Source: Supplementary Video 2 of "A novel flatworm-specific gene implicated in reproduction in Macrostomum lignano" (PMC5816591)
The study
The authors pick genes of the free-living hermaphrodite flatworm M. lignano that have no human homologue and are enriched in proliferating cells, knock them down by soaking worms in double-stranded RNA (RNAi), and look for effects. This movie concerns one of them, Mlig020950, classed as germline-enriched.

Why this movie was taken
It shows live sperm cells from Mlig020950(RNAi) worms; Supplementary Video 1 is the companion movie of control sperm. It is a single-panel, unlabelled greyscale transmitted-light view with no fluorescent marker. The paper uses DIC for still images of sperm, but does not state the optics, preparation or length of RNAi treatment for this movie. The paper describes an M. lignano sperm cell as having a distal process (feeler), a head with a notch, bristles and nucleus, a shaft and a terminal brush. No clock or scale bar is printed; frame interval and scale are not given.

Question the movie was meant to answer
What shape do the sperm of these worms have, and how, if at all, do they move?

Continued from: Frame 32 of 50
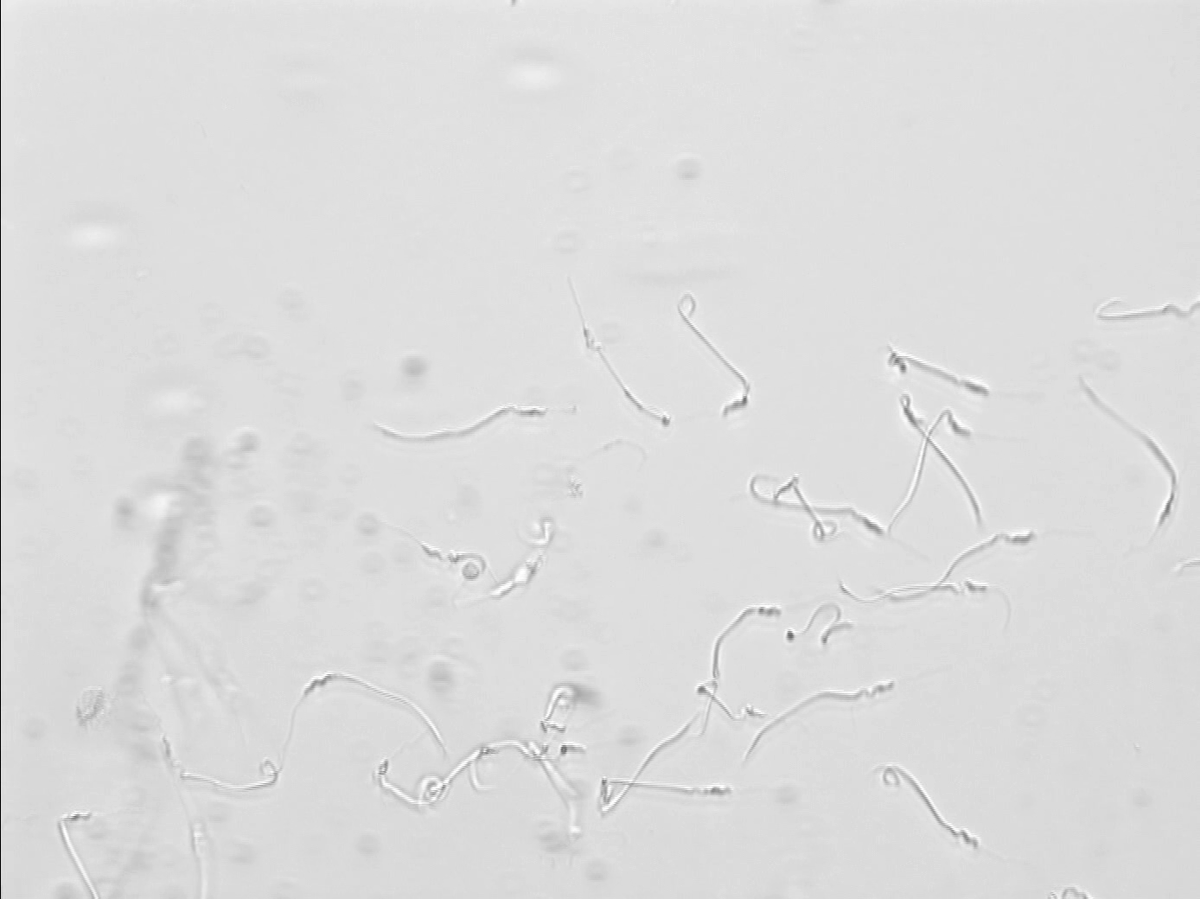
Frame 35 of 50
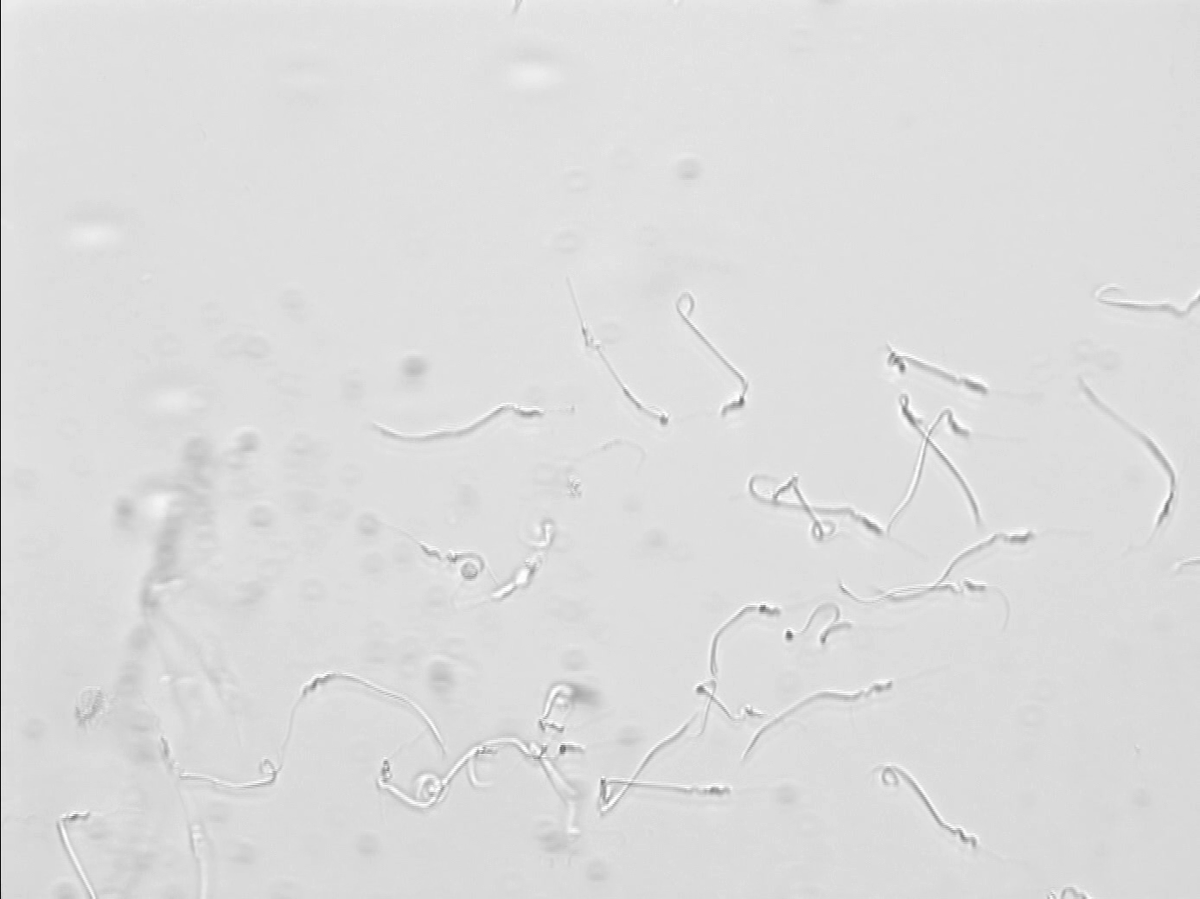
The sperm at the far edge of the field is again the most active cell, and it now bends further than in the stretches described before. Its smooth part swings steadily through level until it slopes the opposite way, the hooked end rising while the part beside the dense segment dips into a distinct V-shaped kink. The terminal hook keeps its curl. Because the angle at that kink changes while adjacent sperm stay still, active bending near the junction, probably by sliding of microtubules beneath the membrane, remains more likely than drift, although the cell could also have rolled. The movement still does not amount to clear travel.

In the lower group, the curved sperm ends the slow inward swing that its smooth end has made over the last several stretches and moves it back outward, rounding its bend; its dense segment changes appearance at the same moment, so the cell may also have rolled. The isolated looped sperm stays quiet, and most others keep their hooks, loops and swellings. So even the most active cell bends its shaft without visible progress; whether knockdown or adhesion to the glass limits it is still open.

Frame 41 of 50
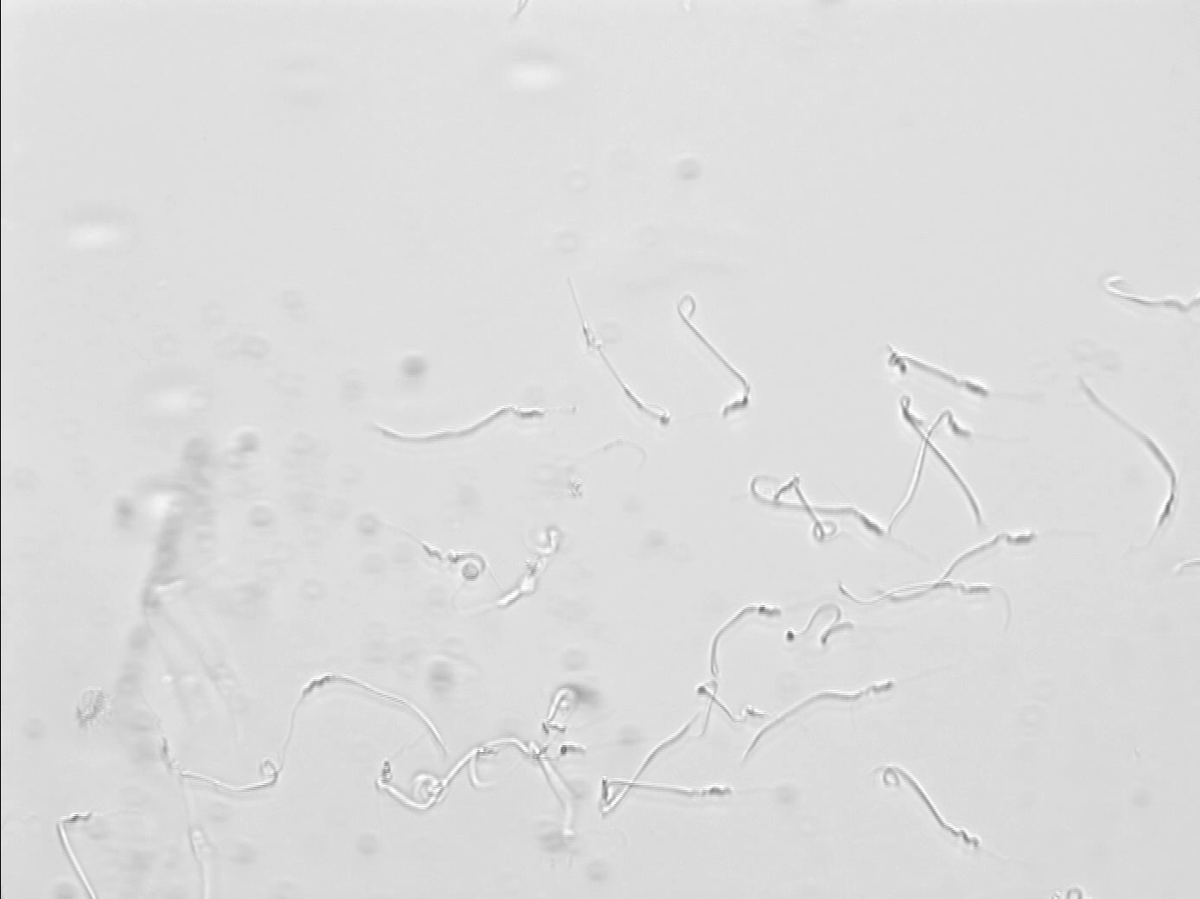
The sperm at the far edge of the field pauses near its new slope and then bends further. For several frames its shaft stays within a narrow range, coming briefly closer to level, while the V-shaped kink beside the dense segment opens into a smooth arc and then re-forms. At the end the hooked end lifts and the shaft slopes the opposite way more steeply than before, with a shallower kink still present. The kink thus opens and closes while the shaft hardly swings, so the bend at the junction and the tilt of the shaft are partly separate; the tilt probably pivots further along, nearer the dense segment or out of view. This fits intermittent active bending in a partly anchored cell, though a tug on its hidden end could look similar.

In the lower of two crossing sperm, the folded region beside the dense segment opens out and flattens, again a local change at the junction. The swollen, bent cell near the middle keeps drifting sideways without bending; its outline looks different mainly because it is sliding over debris. Most others keep their hooks and loops, and none clearly swims, so bending still produces no visible progress.

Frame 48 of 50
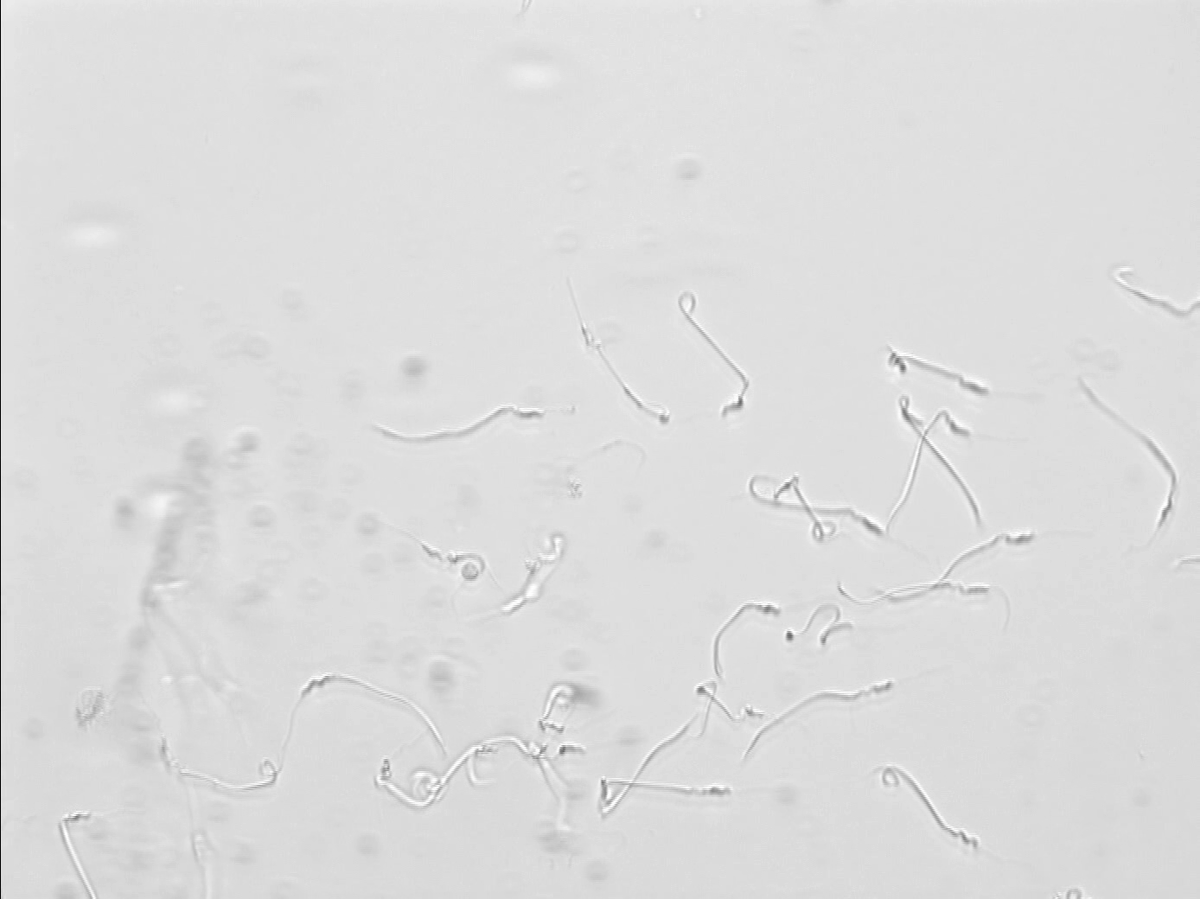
The most active sperm, at the far edge of the field, carries its last swing further. Its shaft soon reaches its steepest opposite slope, hooked end highest, and then holds near that angle. Meanwhile the V-shaped kink beside the dense segment first deepens, opens until the whole shaft lies in one smooth arc, and then re-forms by the end. The terminal hook persists. The junction therefore bends and unbends repeatedly with the shaft almost steady, which fits renewed microtubule-driven force in a cell still held somewhere along its length. The hooked end also moves slightly toward the hidden part, but bending or a tug could cause that, so it does not show swimming.

The isolated looped sperm becomes active again after its quiet spell: the bend beside its dense segment jumps outward briefly, returns, and by the end has drawn slightly inward with the loop intact. The swollen, bent cell keeps sliding sideways at much the same pace and without changing shape, so drift explains it better than active bending does.

Most other sperm keep their hooks and loops, and none clearly swims. Weak residual motility remains the best reading; only the control can show whether the knockdown limits it.

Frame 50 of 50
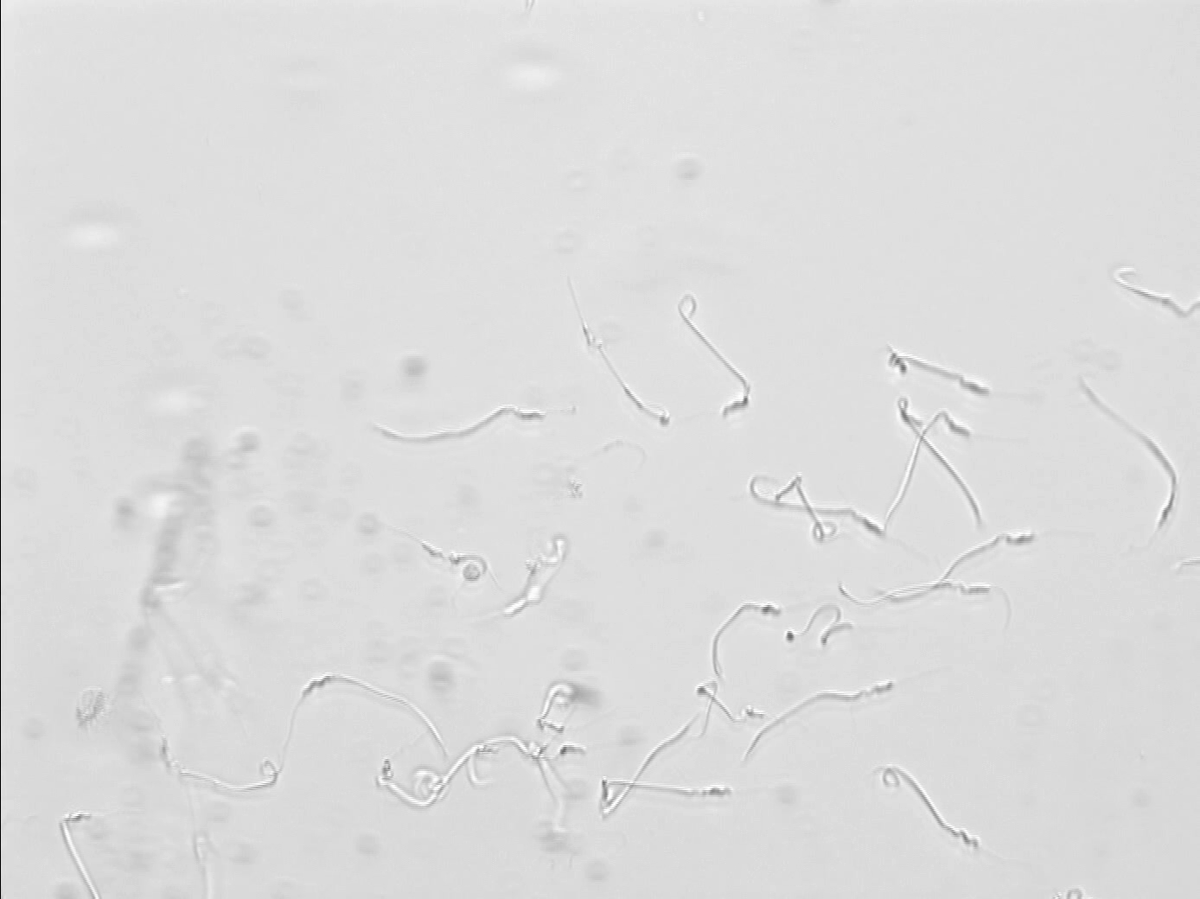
The sperm at the far edge of the field ends the movie still flexing. Its V-shaped kink beside the dense segment sharpens and its shaft flattens slightly, while its hook persists. The isolated looped sperm reverses its latest inward bend: the part joining its shaft to its dense segment shifts slightly outward, with the tip of that segment almost fixed. Both cells again bend near this junction, which fits intermittent, local force from microtubules beneath the membrane, although these last shifts are small.

The other sperm keep their kinks, hooks and swellings to the end. Across the movie, then, these RNAi worms have made elongated sperm with distinct regions, but many are bent or looped, only several flex, mostly weakly, and none clearly swims. The companion control movie shows what is missing: there, many sperm carry several smooth, alternating bends along the portion next to a straight dense segment, and those bends form and shift from frame to frame. Here the same portion is mostly a stiff rod or fixed curve that hinges at one place. Bending machinery is therefore not wholly lost, but an organised series of bends is not seen. Control sperm are also mostly held in their clump, so the lack of travel here means less than the lack of waves. Adhesion or release damage could still contribute.

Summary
*Macrostomum* sperm are long threads; in other work the sperm body undulates inside the partner's antrum [PMC8802240], probably through microtubules beneath the membrane. Sperm from these RNAi worms are elongated and regionally differentiated from frame 1, usually with a smooth portion, a dense knobbly segment (probably nuclear) and often a fine filament. Many are kinked, hooked or looped, and a few carry swellings.

Most hold these shapes through frame 50. The sperm at the far edge of the field is the most active: it kinks and reopens from frames 1–9, is steepest around frame 12, levels and tilts repeatedly in frames 13–32, slopes the opposite way by frame 35 and further by frames 43–48, a total swing of roughly 80°. The isolated looped sperm flexes out and back in frames 5–13, bends again in frames 18–27, rests, and resumes from frame 43. The curved sperm of the lower group swings its smooth end outward in frames 1–9, slowly inward until frame 32, then back outward. The short bent sperm and a few others flex weakly. The swollen, bent cell slides sideways at a nearly steady pace by about half its visible length, without changing shape; passive drift probably explains this. No cell clearly swims. Real times are unknown because the frame interval is not given.

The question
Taken with the control movie, this movie answers the question in outline. Shape: the sperm are elongated and regionally differentiated, but many have persistent kinks, hooks or terminal loops (compare frames 1, 27 and 50). Control sperm instead have a straight, smooth dense segment beside a portion thrown into several regular, alternating bends. Movement: control bends form, shift and change along the cell, whereas these sperm show sparse bending at one or two fixed places with no travelling wave; the far-edge sperm shows it best in frames 13, 25, 35 and 50. Bending capacity is therefore probably not wholly lost, but organised undulation is. Free swimming is not a fair test, because control sperm are also mostly held in a clump. The contrast supports an effect of the knockdown on sperm shape and beating, but it rests on one field each, with differently prepared sperm (clumped beside a worm in the control, scattered here), so adhesion or release damage could still contribute. Bristles cannot be identified with confidence, and feeler and brush cannot be assigned with certainty.

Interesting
First, several active sperm flex where the smooth portion meets the dense segment. In normal sperm the body ends in the bristles, and the shaft beyond holds the nucleus as a train of condensed chromatin packets [PMC2795745], so this hinge may lie where the bristles should sit and where a flexible body meets a stiffer, nucleus-packed shaft. I am moderately sure of the location but unsure of the cause; faster imaging with DNA and tubulin labels, plus electron microscopy, could test it.

Second, terminal loops on the smooth portion persist in separate cells, including the isolated looped sperm from frame 1 to frame 50, in the portion that probably corresponds to the undulating part of control sperm. Uneven microtubule length or membrane attachment could lock in a curve and stop bends from spreading. Persistence is clear; the cause is a guess. Electron microscopy and comparison of sperm inside testes and seminal vesicle would separate faulty assembly from release damage.

Third, activity differs greatly between cells, and the looped sperm pauses and resumes, while in the far-edge sperm the junction kinks and opens in frames 36–40 with the shaft almost steady. Knockdown, maturity, energy supply or adhesion may vary. The unevenness is fairly certain; its cause is not. Tracking many control and RNAi sperm on non-stick surfaces, with viability dyes and ATP measurements, could distinguish these.

